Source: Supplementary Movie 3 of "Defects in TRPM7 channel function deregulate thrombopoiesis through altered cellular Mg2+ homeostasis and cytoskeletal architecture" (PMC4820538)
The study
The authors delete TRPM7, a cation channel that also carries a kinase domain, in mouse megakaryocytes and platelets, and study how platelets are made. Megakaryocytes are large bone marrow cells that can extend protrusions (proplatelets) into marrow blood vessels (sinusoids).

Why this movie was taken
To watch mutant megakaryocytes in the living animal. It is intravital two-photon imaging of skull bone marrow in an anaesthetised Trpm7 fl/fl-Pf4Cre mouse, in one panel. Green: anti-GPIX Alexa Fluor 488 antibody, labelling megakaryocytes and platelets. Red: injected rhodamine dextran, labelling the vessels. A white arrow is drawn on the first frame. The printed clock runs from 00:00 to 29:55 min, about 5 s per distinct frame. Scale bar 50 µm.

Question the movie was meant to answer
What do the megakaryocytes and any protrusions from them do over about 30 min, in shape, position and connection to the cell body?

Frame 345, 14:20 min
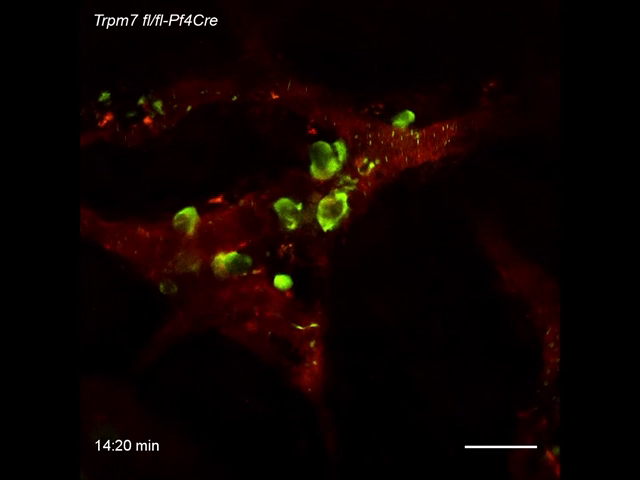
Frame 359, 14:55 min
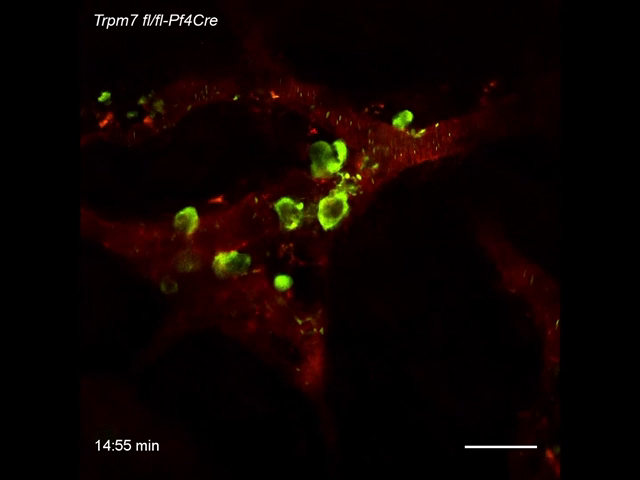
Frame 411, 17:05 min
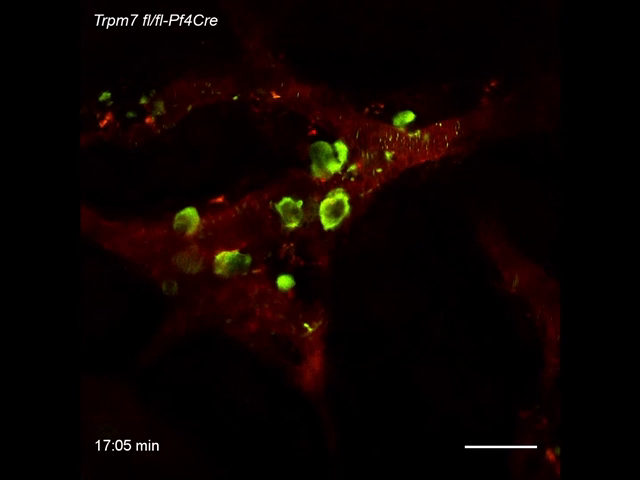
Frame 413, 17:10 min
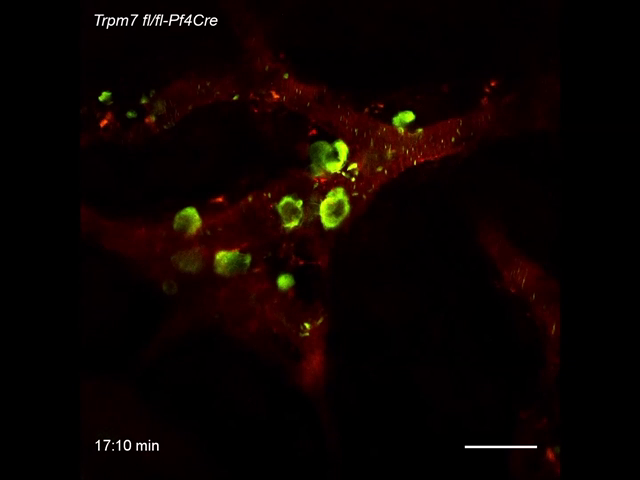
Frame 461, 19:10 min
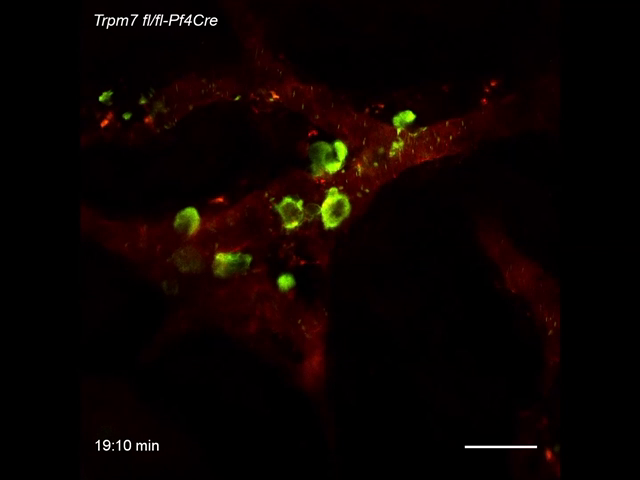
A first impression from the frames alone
GPIX-positive clusters repeatedly assemble and disperse around a dim stationary mass. Frames: clusters, loops or chains appear at about 13–16, 17:10, 21:20–22:10, 26 and 27–29 min, each lasting tens of seconds to a few minutes. A dim rounded mass about 15–20 µm wide is clearest at 19:35–19:40 in the same region. Inference: an intraluminal or deeper megakaryocyte could shed material in bursts, or could act as an obstacle in whose wake platelets slow and stick. Episodic shedding without a long proplatelet would be a notable route of platelet release in this mutant. Depth changes alter visibility, so apparent episodes need checking.

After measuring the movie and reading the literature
Slow platelet-like clumps gather at a vessel junction
In one film of a mouse lacking TRPM7 in its platelet-making cells, slow platelet-like clumps form, creep along and break up at a vessel junction in the later part of the 30 minutes; whether they are passing platelets that stick or pieces shed by the parent cells cannot be told from the film.

What cannot be tested comes first: the film has one plane, one label for both platelets and megakaryocytes, and 5 s between frames. The source of the clusters therefore cannot be established.

What is seen: in this one Trpm7-mutant field, most early green specks at the junction are streaks present in a single frame. Later, larger objects linger, join into chains, loops and clumps, creep and disperse. Of 48 long-lived tracks, 46 start after 10 min. The imaging plane was changed about seven times. Two of the five episodes named by the first reader involve such changes; three do not. Removing every track touched by a plane change leaves 26, of which 24 start after 11 min; 14 of these 24 grow and then shrink. One cluster went from 68 to 133 to 64 µm2 in about two minutes at constant focus. The episodes have no convincing rhythm. The dim mass is real but brightens with focus, as a megakaryocyte at another depth would; whether it is inside the vessel is unknown.

Evidence on origin is mixed. For passing platelets that stick: spot number is nearly constant as size and persistence rise, clumps also appear on the upper branch wall, and the mass does not dim as a clump grows. Fast specks fall in the junction only, and still fall after correcting for area hidden by clusters. But that fall begins only after about 20 min; for the clusters at 11-19 min there is none. For shedding: the earliest clusters sit at the tip of the arrowed protrusion, which becomes beaded and is not seen by about 17 min, and 7 of 24 clean tracks start beside a megakaryocyte where about 2 would be expected. That enrichment fits adhesion equally. Plane changes at 13.1 and 14.8 min mean the disappearance cannot be called detachment. I put capture at about 50% and shedding at 28%.

The rise is seen in 0 of 2 other movies; wild type does show slow specks near megakaryocytes. No genotype claim follows. Light or dye injury was not tested.

The source paper shows this field at 10:55 min and says bulky protrusions stay attached; the passages, Fig. 2 and supplement text consulted do not describe clusters. Dynamic aggregates that grow and slough are known in liver sinusoids after LPS, and detaching megakaryocyte protrusions in marrow. What remains new is the location, in one movie.

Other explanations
1. Fragmentation of the arrowed protrusion or shedding by nearby megakaryocytes as main source, 28%. For: clusters at 11:10-13:00, constant focus, appear exactly at the protrusion tip, which becomes beaded and is not seen by about 17 min (1 of 1 protrusion); starts enriched beside megakaryocytes, 7 of 24; no fall in fast spots at 11-19 min; downstream box peaks at 22.3-23.3 min. Against: plane changes at 13.1 and 14.8 min; no visible source loss; most starts (17 of 24) are not beside a masked megakaryocyte; no lasting rise downstream.
2. Focus or optical sections of a deeper megakaryocyte only, 12%. For: the mass follows focus; two of five episodes involve plane changes; 22 of 48 tracks touch one. Against: 24 clean late tracks, and moving objects.
3. Local or general slowing of flow, 10%. For: fewer fast spots in the central junction late; downstream persistence rises at times after 22 min. Against: right-vessel spots stay non-persistent.
4. Wake of the mass as obstacle: sub-case of the best reading, unproven. 5 of 24 clean late tracks start within 12 µm of the mass centre; no flow field.

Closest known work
Nearest: PMC3176312 (opened): in mouse liver sinusoids after LPS, platelet aggregates continually expand and slough off, often on neutrophils or Kupffer cells, with brief contacts only in untreated mice. Same: dynamic reversible aggregates in sinusoids. Differs: organ, LPS, anchoring cell, genotype. Left as new: only the place, beside megakaryocytes in marrow of one mutant mouse.
PMC6211653 (opened): large megakaryocyte protrusions enter marrow sinusoids, move and detach, with free proplatelet-like structures. Differs: no repeated clusters at one site in the passages read.
PMC10572188 (opened): embryonic megakaryocytes release buds under 10 µm without long proplatelets; embryo, not adult.
PMC12687593 (not opened, abstract opening only): simulated reversible VWF-platelet aggregates near microvessel walls.

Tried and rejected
My first reading, that loss of fast spots shows capture throughout, was narrowed: it holds only after about 20 min. Red/green ratio to tell protrusion from clusters: overlapping, 0.75-1.11, with some near-saturated pixels. Periodicity: none convincing. Repeated frames: no kept pair near-identical (minimum difference 0.47). Drift is several px and slow, smaller than what would create clusters. True upstream/downstream flux: not measurable at 5 s.

